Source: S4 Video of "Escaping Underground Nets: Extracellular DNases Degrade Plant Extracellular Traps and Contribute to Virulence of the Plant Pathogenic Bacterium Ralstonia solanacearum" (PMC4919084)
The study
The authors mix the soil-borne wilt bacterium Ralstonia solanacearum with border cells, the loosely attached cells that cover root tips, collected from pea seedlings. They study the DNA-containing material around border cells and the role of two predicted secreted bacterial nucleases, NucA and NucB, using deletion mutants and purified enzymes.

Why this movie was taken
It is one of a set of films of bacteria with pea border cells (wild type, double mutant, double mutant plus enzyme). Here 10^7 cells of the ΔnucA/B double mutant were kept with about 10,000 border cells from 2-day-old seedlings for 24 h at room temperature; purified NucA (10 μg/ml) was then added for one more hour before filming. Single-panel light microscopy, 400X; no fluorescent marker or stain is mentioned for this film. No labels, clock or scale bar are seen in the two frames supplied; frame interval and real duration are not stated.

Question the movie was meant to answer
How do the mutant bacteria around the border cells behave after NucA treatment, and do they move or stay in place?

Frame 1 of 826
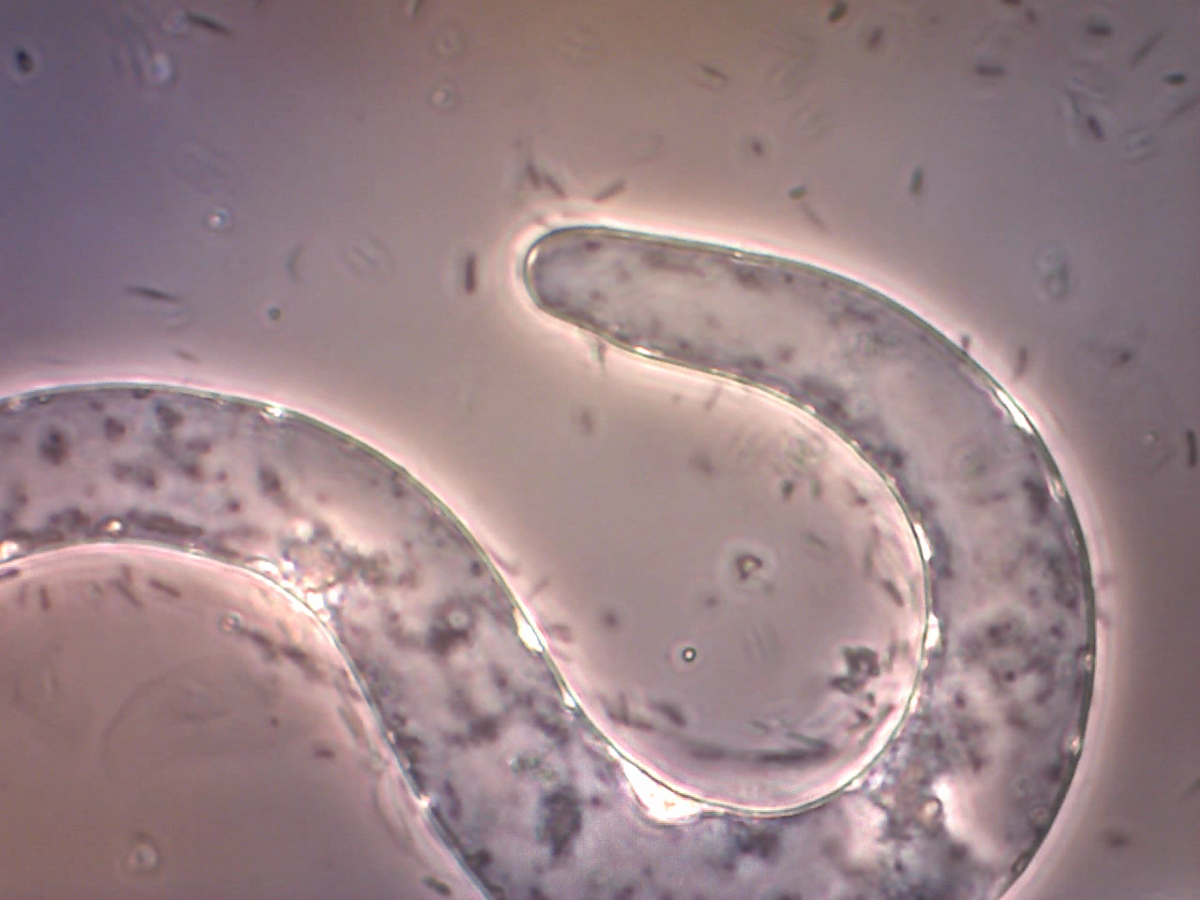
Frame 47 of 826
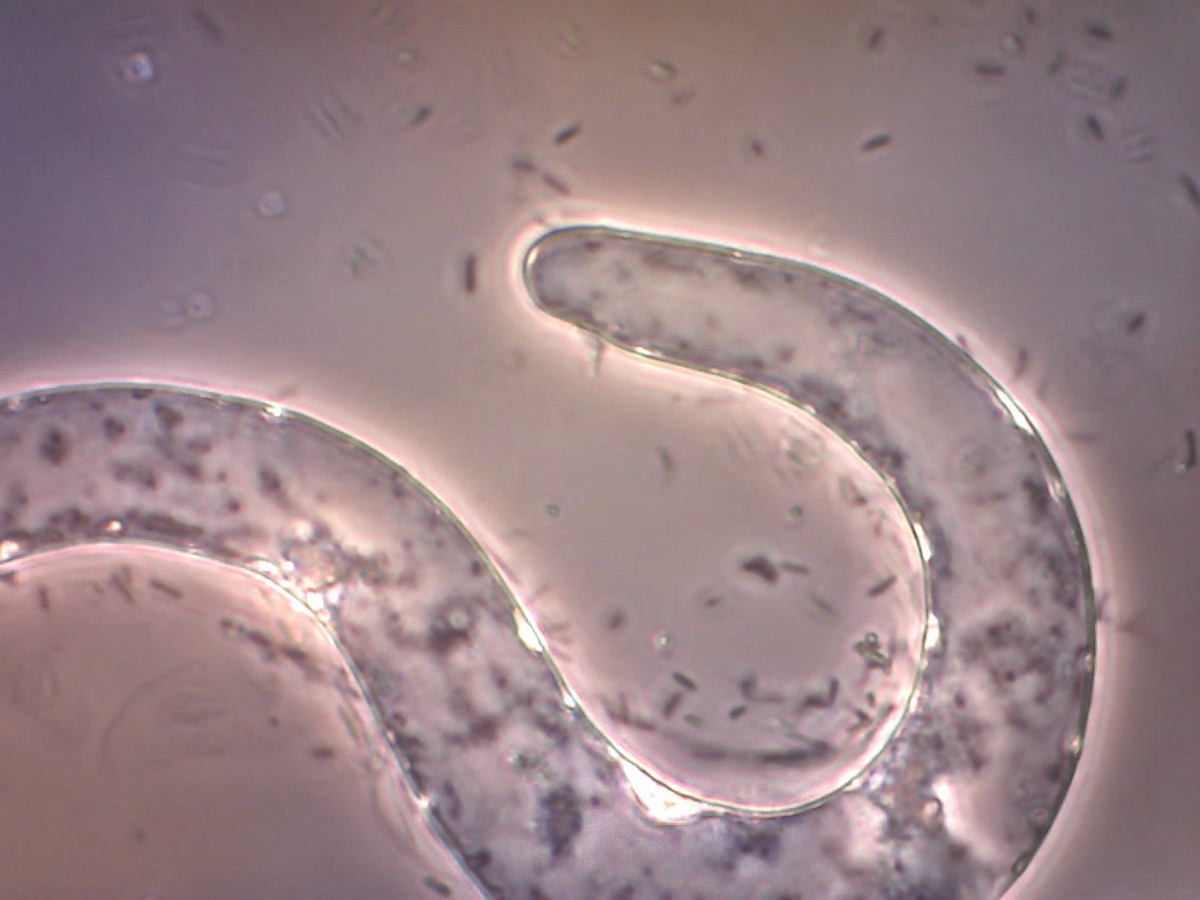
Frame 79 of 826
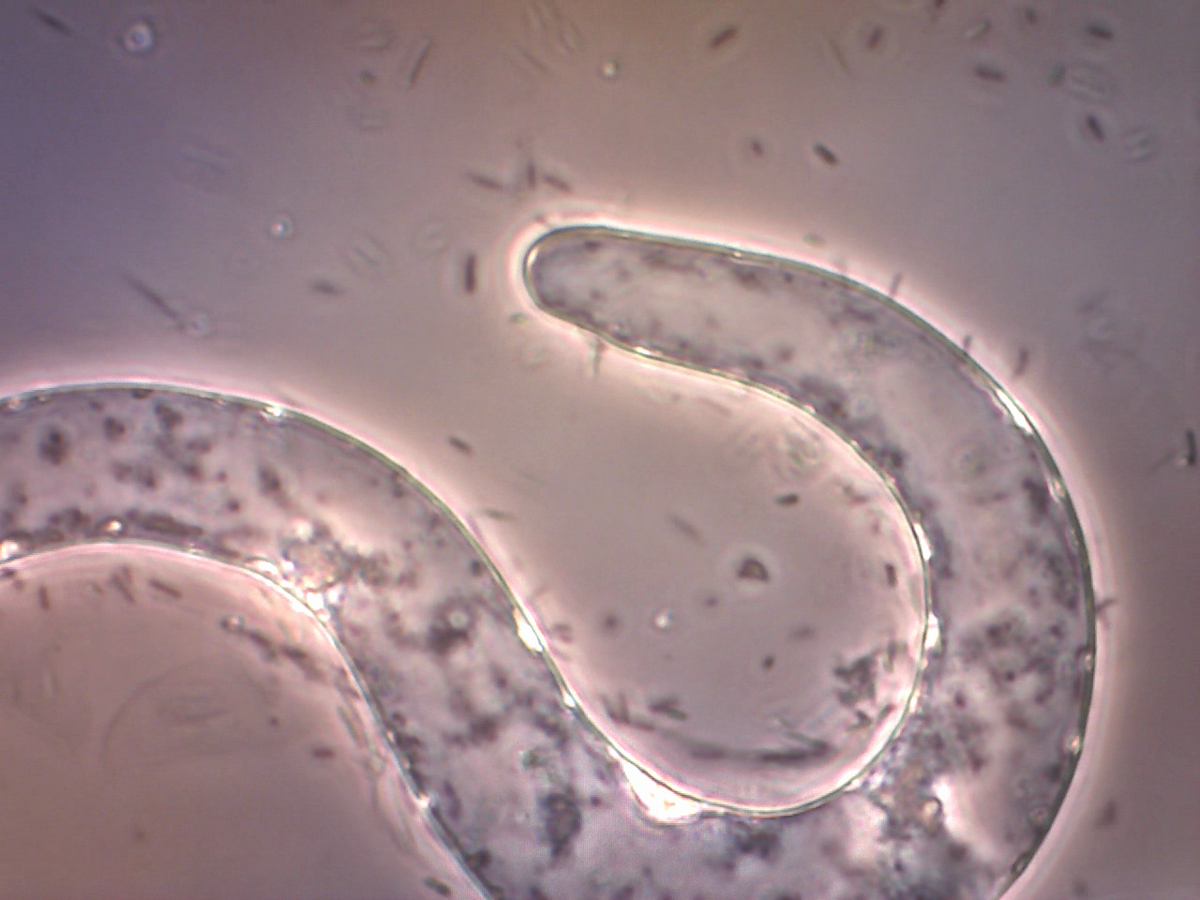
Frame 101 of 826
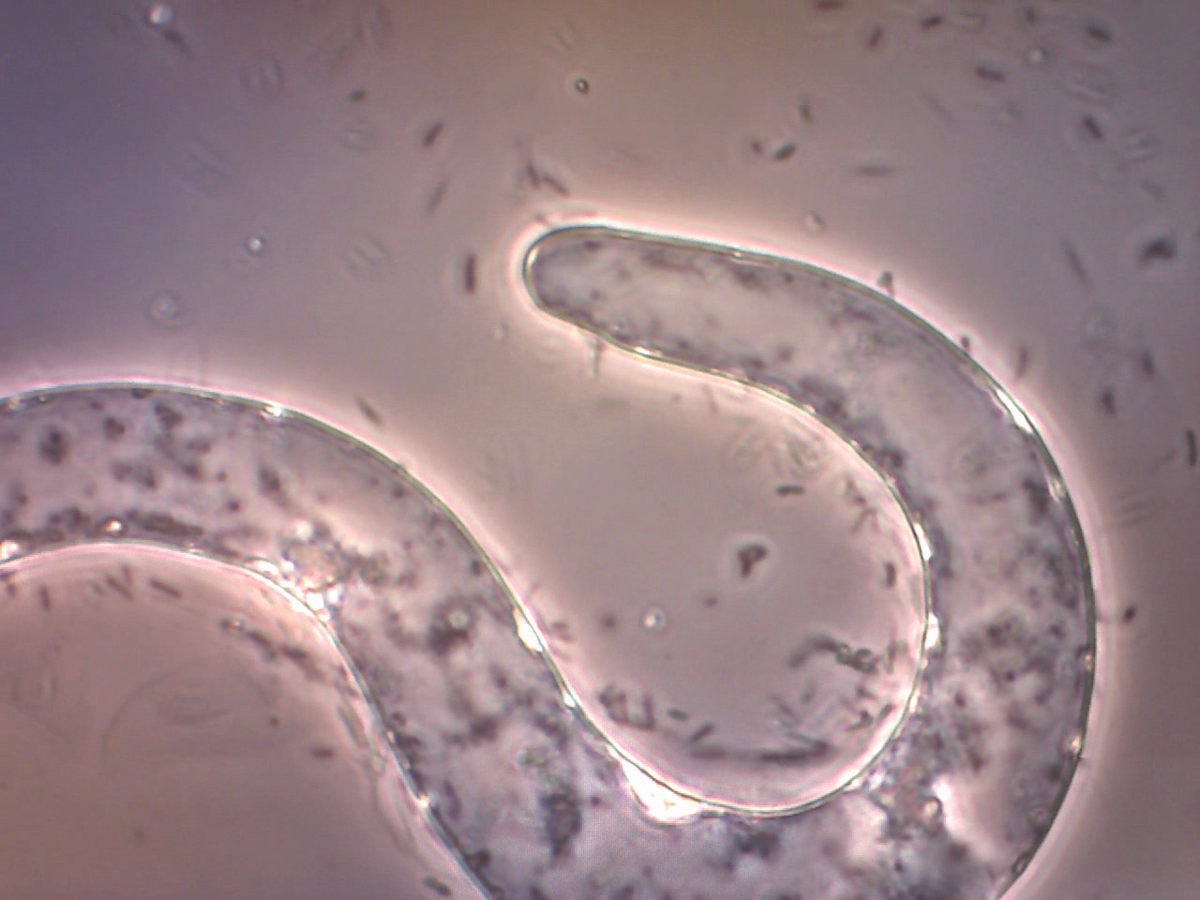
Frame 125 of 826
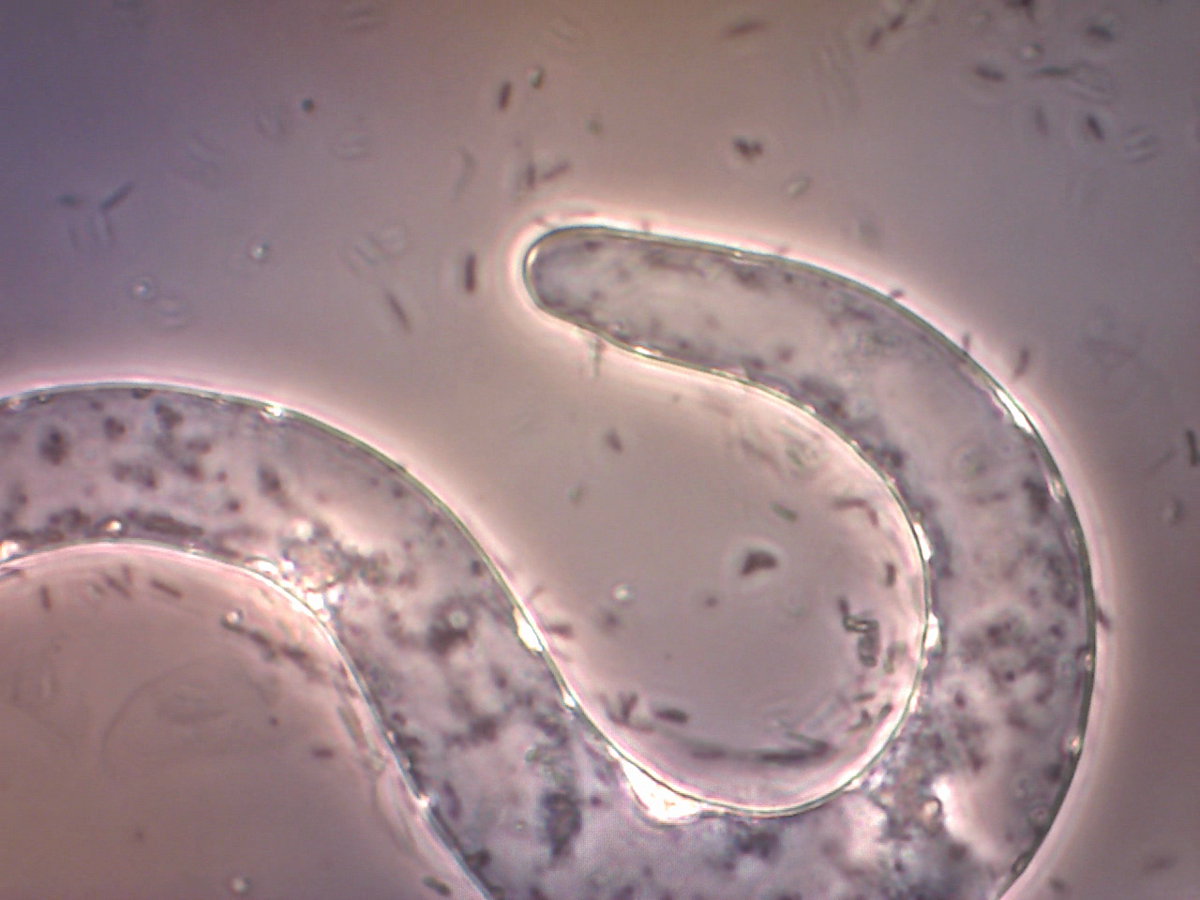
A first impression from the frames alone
NucA-treated mutant bacteria stay on an elastic, reusable tether. Seen: the clump extends arms, opens into strands and recoils to the same base throughout (e.g. 24-71, 101-142, 212-236, 387-409, 509-566), and parted pieces come back. Recoil after apparent separation needs links that are long, slack and mostly invisible. Established: border cell slime holds polysaccharide and protein as well as DNA. Inference: the hold that remains after an hour of NucA may be a nuclease-resistant polymer, pili or bacterial EPS, so DNA would not be the only material that retains cells.

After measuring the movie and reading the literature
A clump of bacteria stays leashed after NucA
In one film taken an hour after a DNA-cutting enzyme was added, one wriggling clump of bacteria stays loosely held beside a plant cell while others swim past; what holds it was not tested, and undigested DNA is the simplest candidate.

The film was made to show that NucA frees nuclease-deficient Ralstonia from pea border cell traps. By eye, many bacteria swim freely. The first reader picked out one clump that does not leave and proposed an elastic, reusable, perhaps non-DNA tether. Elasticity and material were not testable here: there is no clock and no stain.

The clump itself is real. A multi-cell object was found there in 413 of 413 sampled frames, with a scatter of about 15 px rms, under a rod length, although its centre creeps about 20 px over the film. Drift is under 1 px. Its shape changes all the time. Its mask correlation, 0.52 falling to 0.23, lies between still rods (0.95 to 0.91) and open water (0.11 to 0). It is held, but slackly.

Return of pieces is less sure. In six windows seen at every second frame I found four candidate partings, and two came back: frames 5-71, with a dark arm to the wall side at 39-47, and, probably, 101-119. In the other two, pieces swam away. My area test did not cleanly confirm the first return: detached area was still high at the merge. Reach peaks are symmetric, but that test is biased. Recoil is therefore not confirmed. Clump area rises, then falls about 40% from its middle level, ending near its start, so neither loss nor gain is shown.

In the other films, the untreated mutant keeps a broad halo (0.89-0.94 at 4 frames). After NucB a changing clump remains, half of it static. Wild type at 24 h leaves some held cells. Mobility does not sort cleanly by treatment: S1, S2 and S5 values lie close together. One field per condition allows no comparison of rates.

The inference that DNA is not the only tie needs the DNA to be gone. Fig 4C speaks against that: after 6 h, NucA leaves about 65% of the no-enzyme signal, DNase I far less; the text's 30% disagrees. Undigested trap is the simplest account. Polysaccharide and protein are possible partners, as are bacterial adhesins. The film cannot choose.

The passages I read report release and do not describe a remnant; the SEM already shows bacteria on threads. I rate this a modest new case of a known kind: one slackly held clump. Staining DNA in such a clump while adding DNase I would decide.

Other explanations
1. Nuclease-resistant slime polysaccharide or protein. For: soybean border cell mucilage has pectin, cellulose, xyloglucan and mannan fibrils plus DNA; pea mucilage is described as fibrillar; NET proteins outlast DNase in mouse liver. Against: no test here separates it from undigested DNA. About 25%.
2. Bacterial aggregate held by pili, EPS or incomplete separation. For: cells stay in contact; a pilus mutant adheres less to tomato roots (abstract only). Against: nothing specific; the paper's epsB test concerns trap release, not holding. About 20%.
3. Unrelated swimmers joining and leaving by chance. For: 2 of 4 candidate partings do not return, and the area test is not clean. Against: visual continuity with a dark arm at frames 39-47, and a clump present in all 413 samples. About 15% as the whole account of the returns.
4. A pocket in the bend with no tether. Swimmers cross the same bay while the clump stays; not counted. About 5%.
5. Imaging artefact. Drift, splices and fixed dirt do not explain it; under 2%.
Rivals 1 and 2 can act together with residual DNA, so the figures do not sum to one.

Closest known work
Nearest: PMC4919084 (the source, opened): same films and bacteria on DNA-containing threads; what is left as new is only the description of one slack, moving remnant clump after NucA. PMC4389265 (opened by passages): DNase removes NET DNA in infected mouse liver, yet about 70% of histones and 50% of elastase stay attached; same idea of a remnant, but no leashed bacteria and another host. PMC7650559 (opened by passages): soybean mucilage fibrils with exDNA and histone; no bacteria on a leash in what I read. PMC9947496 (opened by passages): pea review, mucilage as a fibrillar web that enhances microbe adhesion. PMC7214476, PMC7056806, PMC6476171: abstracts only. A recalled paper on R. solanacearum exDNases and biofilm was not returned by the search, so it is untested.

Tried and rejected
Wider clump mask included fixed wall cells; replaced. Reach-peak asymmetry: no asymmetry, but the test is biased by peak picking and had no positive control. Detached-piece area as a return test: rejected, contaminated and still high at the merge. 'Wall' patch as a static control: rejected, includes border cell body. Small dark object in the bay: not measurable by the mask (dark fraction 0.005), not used. Net loss of cells: not claimed, since the area ends near where it began. NucA-specific effect: not claimed, one field per condition and held cells also in S2.

